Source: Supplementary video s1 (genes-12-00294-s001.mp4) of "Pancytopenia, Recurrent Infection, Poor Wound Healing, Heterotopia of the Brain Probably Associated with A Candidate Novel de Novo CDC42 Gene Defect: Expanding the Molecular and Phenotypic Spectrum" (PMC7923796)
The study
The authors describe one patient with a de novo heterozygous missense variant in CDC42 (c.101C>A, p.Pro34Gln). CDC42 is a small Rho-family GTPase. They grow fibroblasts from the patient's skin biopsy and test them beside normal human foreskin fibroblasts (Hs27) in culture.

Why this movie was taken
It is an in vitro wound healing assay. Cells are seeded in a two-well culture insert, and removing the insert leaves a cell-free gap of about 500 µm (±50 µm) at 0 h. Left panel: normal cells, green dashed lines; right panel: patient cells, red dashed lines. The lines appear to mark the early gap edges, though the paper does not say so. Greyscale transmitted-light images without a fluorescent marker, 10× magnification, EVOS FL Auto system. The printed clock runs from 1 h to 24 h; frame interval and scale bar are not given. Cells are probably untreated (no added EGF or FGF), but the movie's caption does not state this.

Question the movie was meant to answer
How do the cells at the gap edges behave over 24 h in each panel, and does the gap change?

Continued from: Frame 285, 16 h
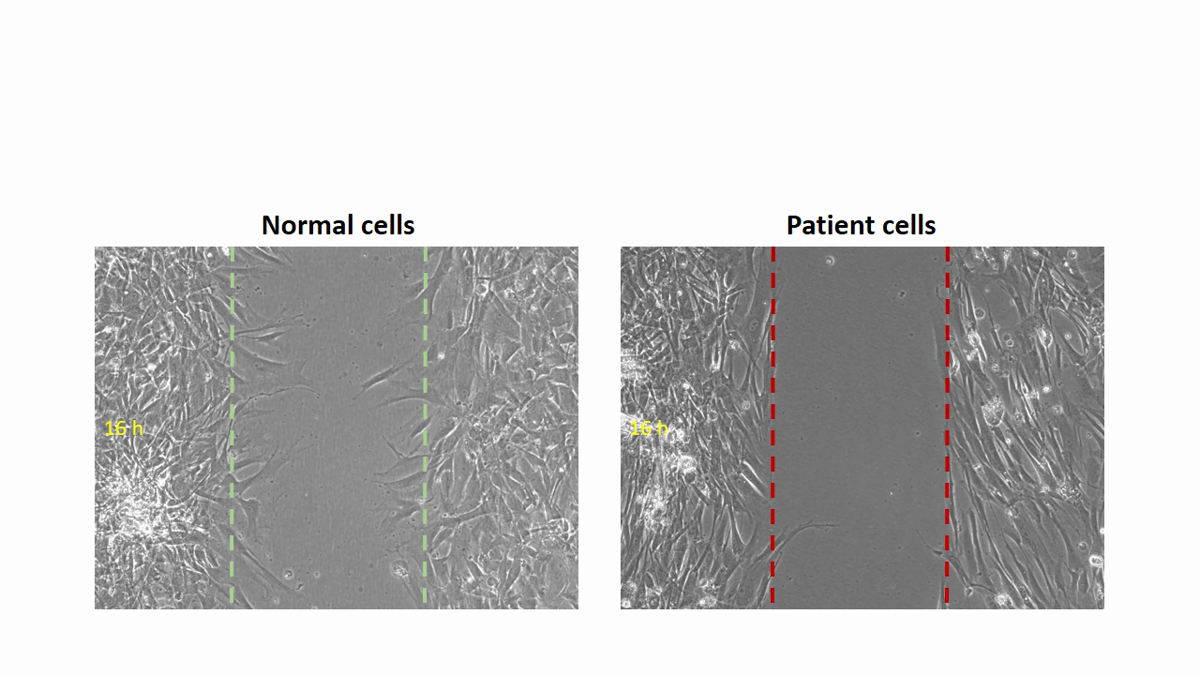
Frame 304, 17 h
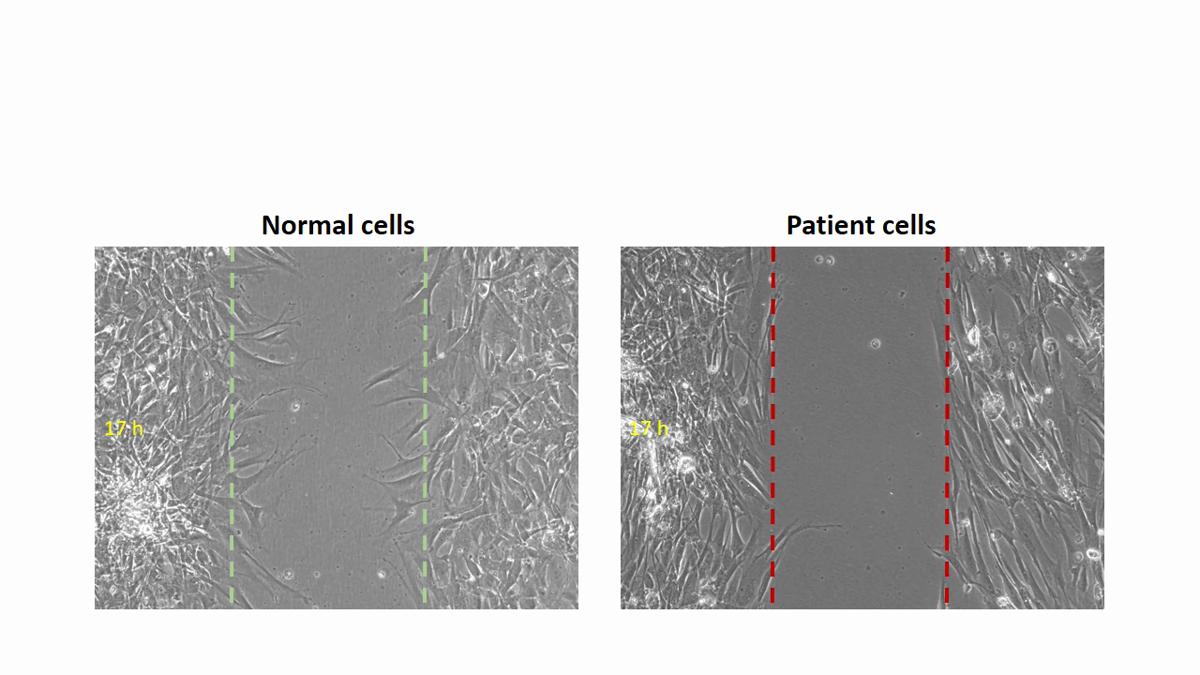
Normal fibroblasts keep filling in behind their front rather than sending it farther. At the upper site facing the leader, border cells that had entered as thin wedges now have thicker, curved bodies in the gap, and lower on that border a slender cell has lengthened obliquely. The leader continues to withdraw: its tip falls back to about a third of the way across and its body slides roughly another 15 µm toward its own border, to which a thin tail still leads. Much of the ground it won has thus been given up, probably because its front adhesions yield while the rear stays attached and myosin pulls between them. Invasion advances because neighbours enter, not because this cell persists.

Patient fibroblasts still do not move their bodies in. The arc gains a few percent of the gap's width, to about two-fifths. Opposite, the thin tip near the lower end still reaches about a sixth of the way across. Protrusion therefore survives, while traction or polarity probably limits follow-through.

New rounded bodies in both gaps have no spread cell or track leading to them, so they probably drifted in and are not evidence of migration.

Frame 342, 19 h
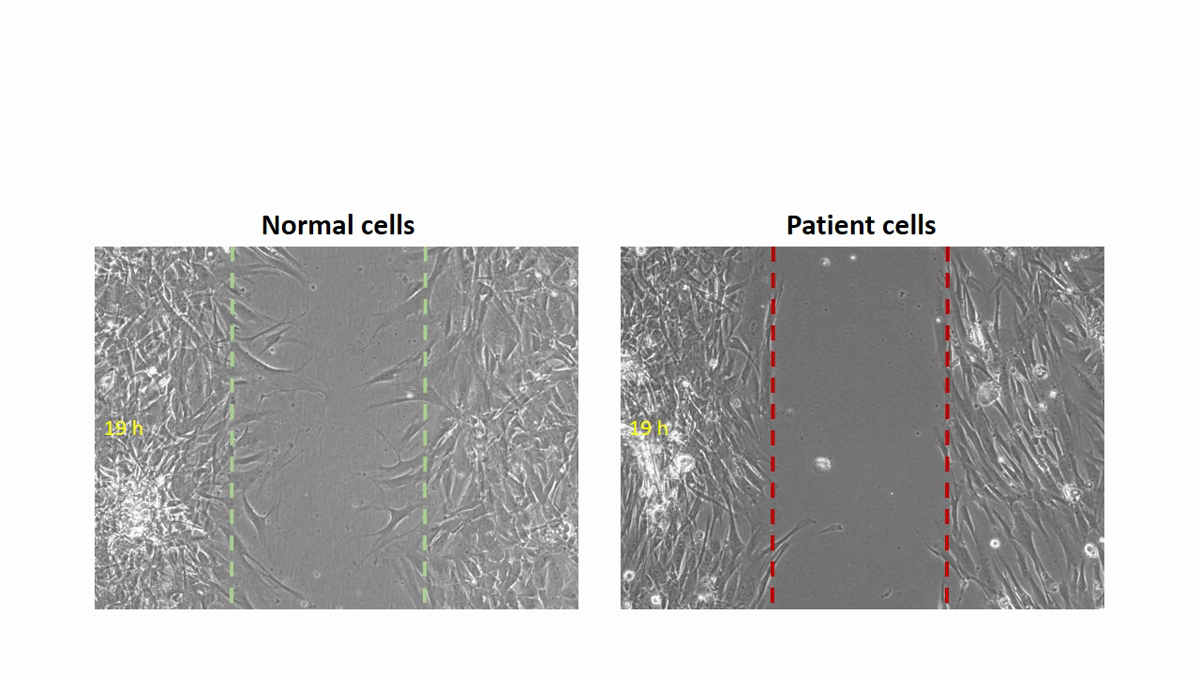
Normal fibroblasts are spreading over ground they already hold rather than moving farther. At the upper site facing the leader, one curved cell now has a faint, rounded margin ahead of its body, probably a thin lamella that adds adhesive area. Lower on the opposite border, a forked cell spreads its arms more widely inside the gap. The leader's retreat has stopped: its body stays put and its tip recovers only slightly by 19 h. The middle stays open.

In the patient culture, the arc holds its tip at about two-fifths of the gap while its shaft fades. A straighter process thickens beside its base through 18 h, and by 19 h it reaches about a quarter. By then the arc's refractile tip looks almost detached, but a barely visible thread still runs back toward the border, so the shaft has probably thinned rather than snapped. The tip could hold, but the body did not follow. Weak traction or polarity fits, though one cell cannot implicate CDC42.

A rounded clump newly in the patient gap has no track behind it, so it probably drifted in.

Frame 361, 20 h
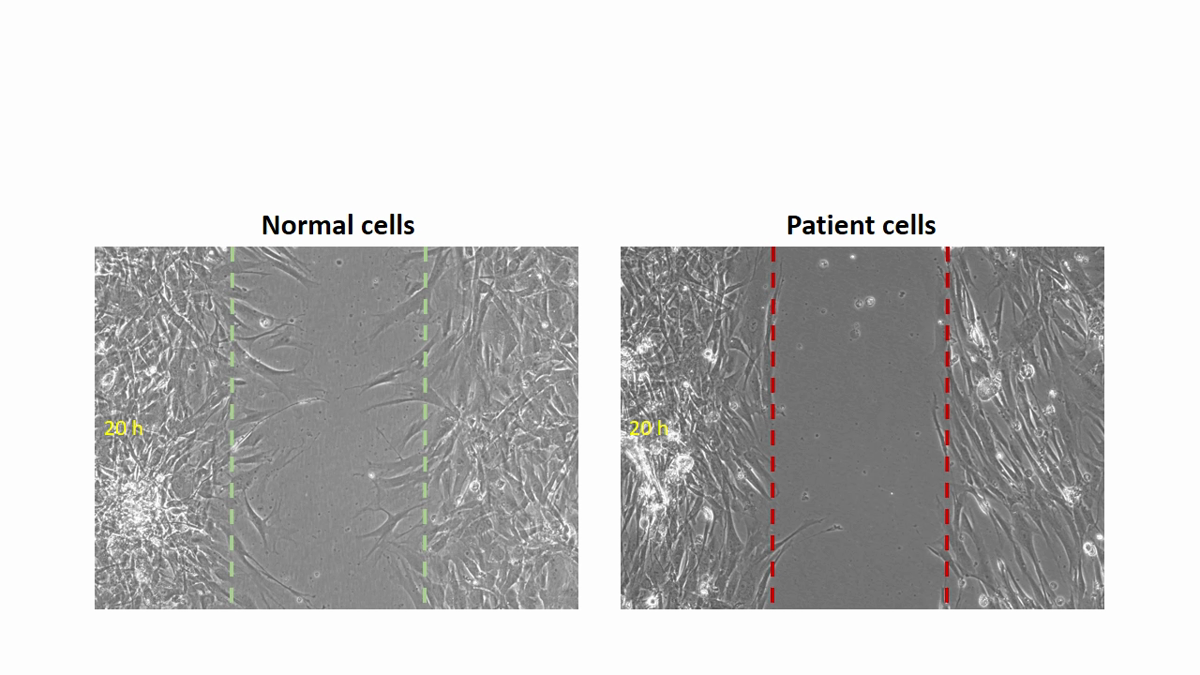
Normal fibroblasts are probing across the last open space at the level of the leader. The leader sends out a hair-thin process that brings its front to within about a twentieth of the gap, some 25 µm, of a facing strand, although its thick body barely moves. That strand, a branched process at 19 h, is now straight, thin and refractile, which suggests tension or the start of withdrawal as easily as reinforcement. No contact is clear. On the leader's border, another process lies just below it, and the forked cell lower down now has several branches, suggesting competing fronts.

In the patient culture, a slender process has lengthened mostly along one border, entering the gap by less than a tenth of its width. This fits weak steering toward open space, though alignment with neighbours could guide it too. Opposite, the arc's faint shaft still joins its tip, which gains nothing, and the straighter process beside it advances slightly.

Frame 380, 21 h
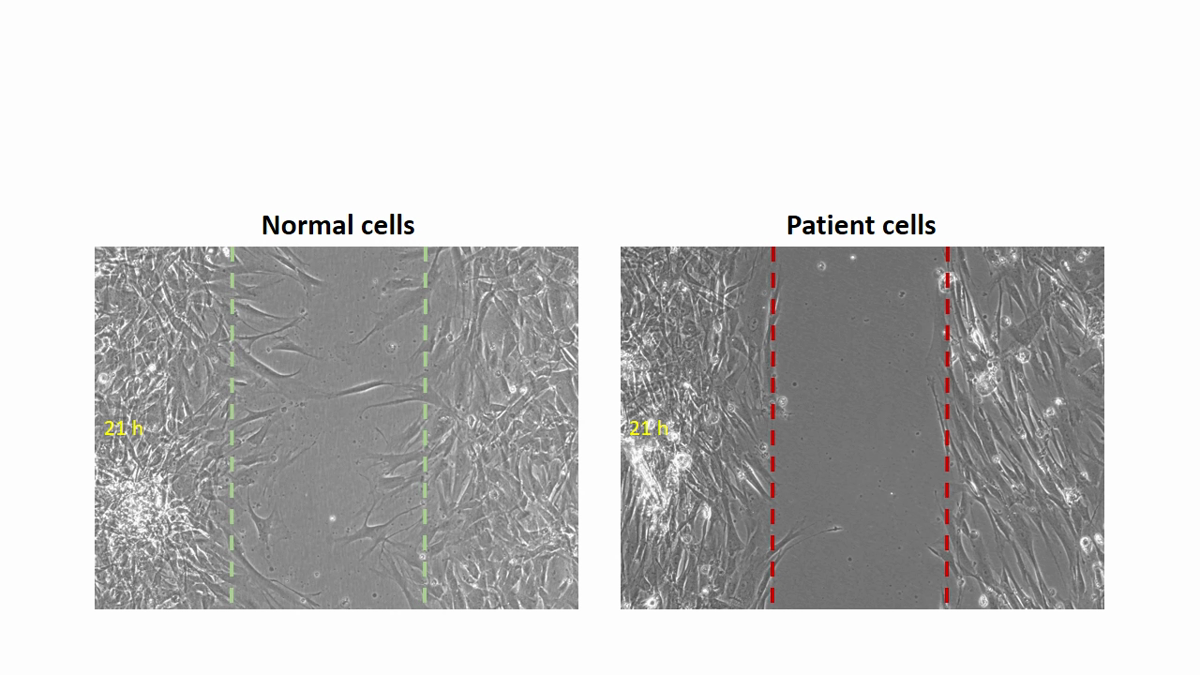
Normal fibroblasts now make one of their clearest advances since the leader's step at 12–14 h. The leader shifts its thick body toward the facing border, along the line its fine process had probed, trailing a thin tail. Its front adhesions are probably holding now while myosin pulls the body along. The move is about an eighth of the gap, near 60 µm, and more than regains the ground it had lost; that is fast for a fibroblast, and because the sheets behind also change more than usual, somewhat more than an hour may have passed. The refractile strand that faced it has gone, leaving small dark remnants, so it withdrew as the leader arrived. Contact could have triggered this, but none was resolved. On the leader's border, an upper process and the forked cell lower down both extend farther, while opposite, a spindle-shaped body now lies well inside the gap. The sheets remain separated along most of the gap.

The patient arc regains a clearer shaft without moving its tip, while the straighter process beside it fades and shortens, suggesting unstable competition between fronts. Opposite, the slender process lengthens mainly along its border, still entering only about a tenth of the gap. Poor steering or weak traction remains plausible, but neighbour alignment and donor differences do too.

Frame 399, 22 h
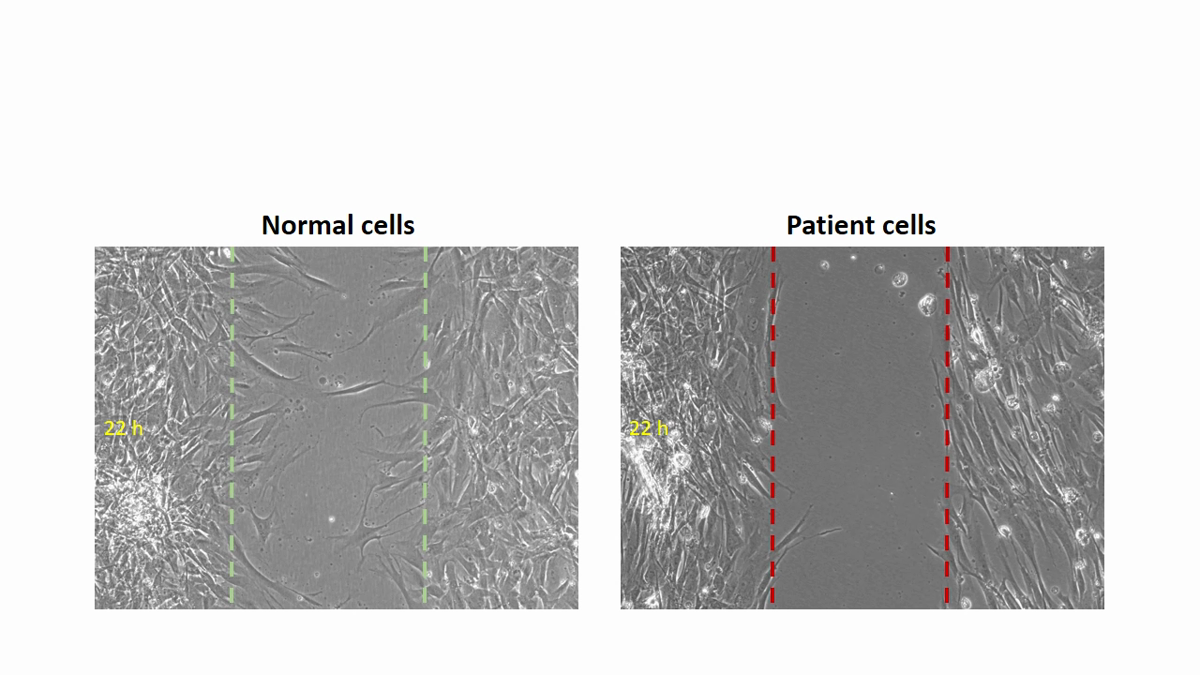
Normal fibroblasts keep narrowing the open middle at the level of the leader, now mainly by processes from both borders meeting just above it. There a process from the facing border and a long, thin one from the leader's border have lengthened until their tips lie within about 10 µm of each other near mid-gap. One curved cell beside them straightens into a thick, continuous spindle angled toward the leader's tip. The remaining space there is small, but contact is not clear at either place. The uppermost process also reaches farther, while the leader adds only a little. Front adhesions probably hold while cytoplasm follows established processes, but advance remains cell by cell, leaving the gap wide lower down.

Patient fibroblasts renew protrusion without bringing bodies in. The straighter process beside the arc thickens and again reaches nearly a quarter of the gap, so its fading at 21 h was reversible; the arc's tip holds still. Two shorter processes appear higher on that border. Opposite, the slender process still extends along the edge rather than inward. Weak steering or traction still fits, without isolating CDC42.

The rounded bodies newly in the patient gap probably came loose from the clump previously on the nearby border and drifted in.

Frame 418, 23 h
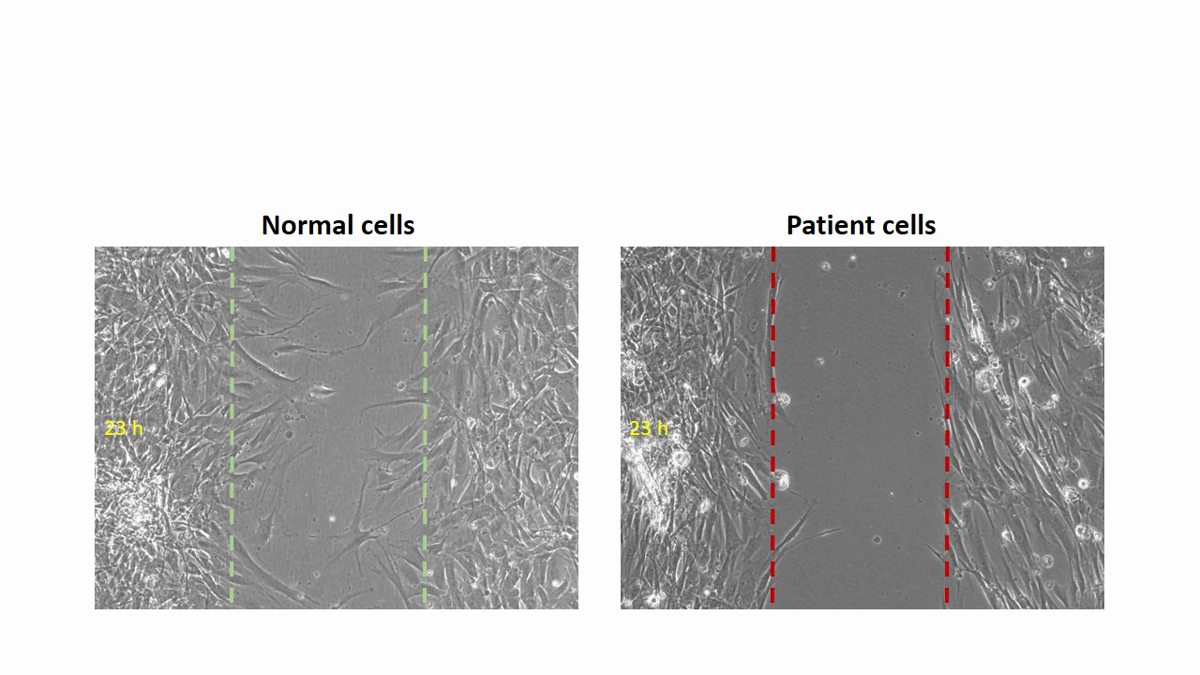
The leading normal fibroblast abandons its stretched, migratory shape. The spindle and long tail collapse into a short, refractile body around and just beyond where its tip had been, close to the facing cell. It has probably released its rear adhesions and contracted, or is rounding for division; detachment is also possible, so this is not simply forward migration. Just above, the two tips that had almost met at 22 h still lie end to end, now nearly or actually touching: the process from the leader's border has advanced a little and the other has drawn back. This may be the first bridge across the gap, although true junctions cannot be seen. The forked cell lower down extends a long, thin process about three-fifths of the way toward the far side.

Patient fibroblasts still explore without carrying bodies far inward. The straighter process gains slightly to over a quarter of the gap, and a neighbour's process converges on its tip, while the arc's tip stays fixed. Opposite, the slender cell thickens along its border rather than turning inward, again fitting weak steering or neighbour guidance. Large rounded bodies now lie at the other border without a track, supporting drift.

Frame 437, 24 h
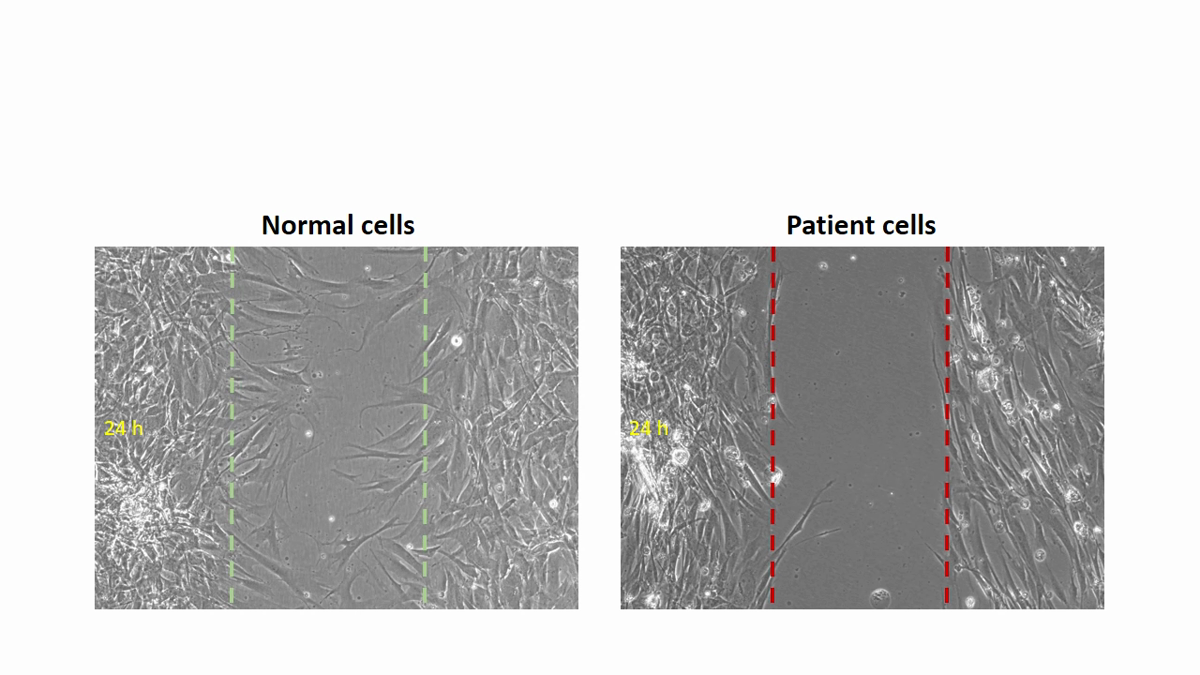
Normal fibroblasts end the 24 h with many cells inside the gap but no closure. Spindle-shaped cells now crowd inward from both borders, several reaching about two-fifths to a half of the way across from the leader's side, so recruitment continues. The meeting tips seen at 23 h have pulled apart as one cell shrank into a short, jagged body, so that bridge was transient; higher up, opposing cells come nearly end to end without clear contact. The forked cell has swung into a long oblique spindle and still has a fine, curved process about three-fifths of the way across. The refractile leader can no longer be identified; it may have respread, divided or detached. Both normal sheets have changed about as much as in three or four usual hourly steps, while the patient sheets changed by an ordinary step. The normal cells may thus have had more than one hour here.

The patient's straighter process advances from over a quarter to a third of the gap, with a branched tip and thick body now inside it. Front adhesions probably held while the body followed, so translocation is rare rather than absent. The neighbouring arc's tip gains nothing. Most of the opposite border stays aligned along a mostly empty gap, with one short oblique process near its lower end.

The patient cells' weaker invasion fits impaired CDC42-dependent polarity or traction, but one patient, different donors and this possible time mismatch cannot establish the cause.

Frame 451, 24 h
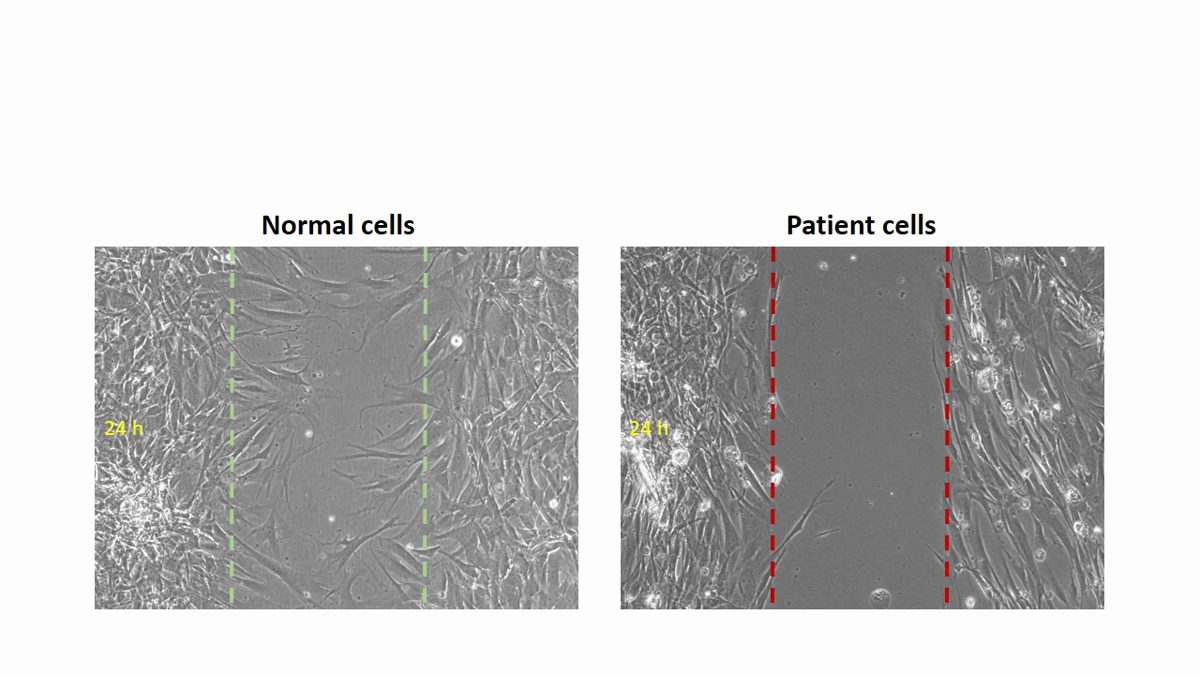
Neither fibroblast population changes here: the clock still reads 24 h and every cell keeps its place, so this is the same time point held on screen. The stillness says nothing about whether migration has stopped.

The endpoint is partial invasion by normal cells, with spindle-shaped bodies well inside the gap from both borders and cells covering roughly half of it, but an open middle, against a nearly empty patient gap. There, one branched cell reaches about a third of the way across, beside the arc's stationary tip at about two-fifths. Opposite, the short oblique process near the lower end reaches about a sixth of the way in, as it has since 4 h, a striking case of a process held for hours without a body following.

Patient cells can therefore extend and hold processes, but few bodies follow. Altered CDC42-dependent polarity or front–rear traction could explain this; so could donor, skin site or density differences, which rescue with wild-type CDC42 would help separate.

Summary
Fibroblasts fill free space by extending actin-driven protrusions, anchoring them and pulling the body after them; in other work, CDC42 helps steer this cycle. At 1 h both gaps are essentially cell-free and border cells lie along the edges. From 2–4 h both populations probe the gap with thin processes. By 6 h a normal cell sends a branched process about a quarter of the way across, and by 10 h normal cells extend steadily from both borders but remain anchored behind. From 10–14 h one normal leader moves its body into the gap, and by 16 h neighbours follow at many sites. The leader slides back from 15 to 17 h, advances again by 21 h, then becomes short and refractile at 23 h. By 24 h many normal spindle-shaped cells cover roughly half of the gap, but the middle stays open.

Patient cells also form processes from both borders. One, present faintly from about 4 h, becomes an arc whose tip creeps to two-fifths of the gap by 17 h and then stops; another holds its length from 4 to 24 h. A patient cell body clearly enters only by 24 h, reaching about a third of the way across. The failing step therefore seems to be follow-through rather than protrusion itself.

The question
Normal edge cells turn inward and invade individually from both borders, so their gap partly fills by 24 h without closing. Patient edge cells mostly stay aligned along the border, and their gap remains nearly empty. The 1 h frame shows the starting state, 16 h and 21 h the growing difference, and 24 h the outcome. The patient gap starts slightly narrower, so a wider gap does not explain the poorer filling.

The normal time axis is not fully reliable. Its 8 h picture is the same as its 11 h picture and belongs at 11 h. From 23 to 24 h its sheets change as much as in three or four usual steps, whereas the patient sheets do not. The difference is already clear at 16–23 h, but its size at 24 h should be read with care. The movie does not show why: there is one patient, a control from another donor and skin site, uneven density, no replicate and no readout of CDC42 activity.

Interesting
1. Patient border cells stay parallel to the gap, and one slender cell lengthens along its edge at 20–23 h. This could mean poor polarity toward free space, or guidance by aligned neighbours. The alignment is clear; its cause is uncertain. Staining centrosomes and Golgi at matched density, with wild-type CDC42 rescue, would test it.

2. The patient arc's tip advances about 10 µm an hour from 9 to 17 h, then barely moves to 24 h while its shaft fades and returns. The tip may adhere firmly without enough traction, or may lack a stable front–rear axis. A normal leader can also slip back, so what differs may be how often cells try again. I am moderately sure the arc is one cell. Paxillin and actin live imaging with traction-force microscopy would distinguish these.

3. Normal tips from opposite borders nearly meet at 22–23 h and have separated by 24 h. A facing strand also disappears as the leader arrives at 21 h, and the leader shortens close to a facing cell at 23 h. Contact inhibition of locomotion, in which protrusions collapse on contact [PMC2927909], could explain all three, but rounding for division could explain the leader. Confidence is low, because contact is unresolved. Faster imaging with membrane and nuclear labels would show whether retraction follows contact or mitosis.

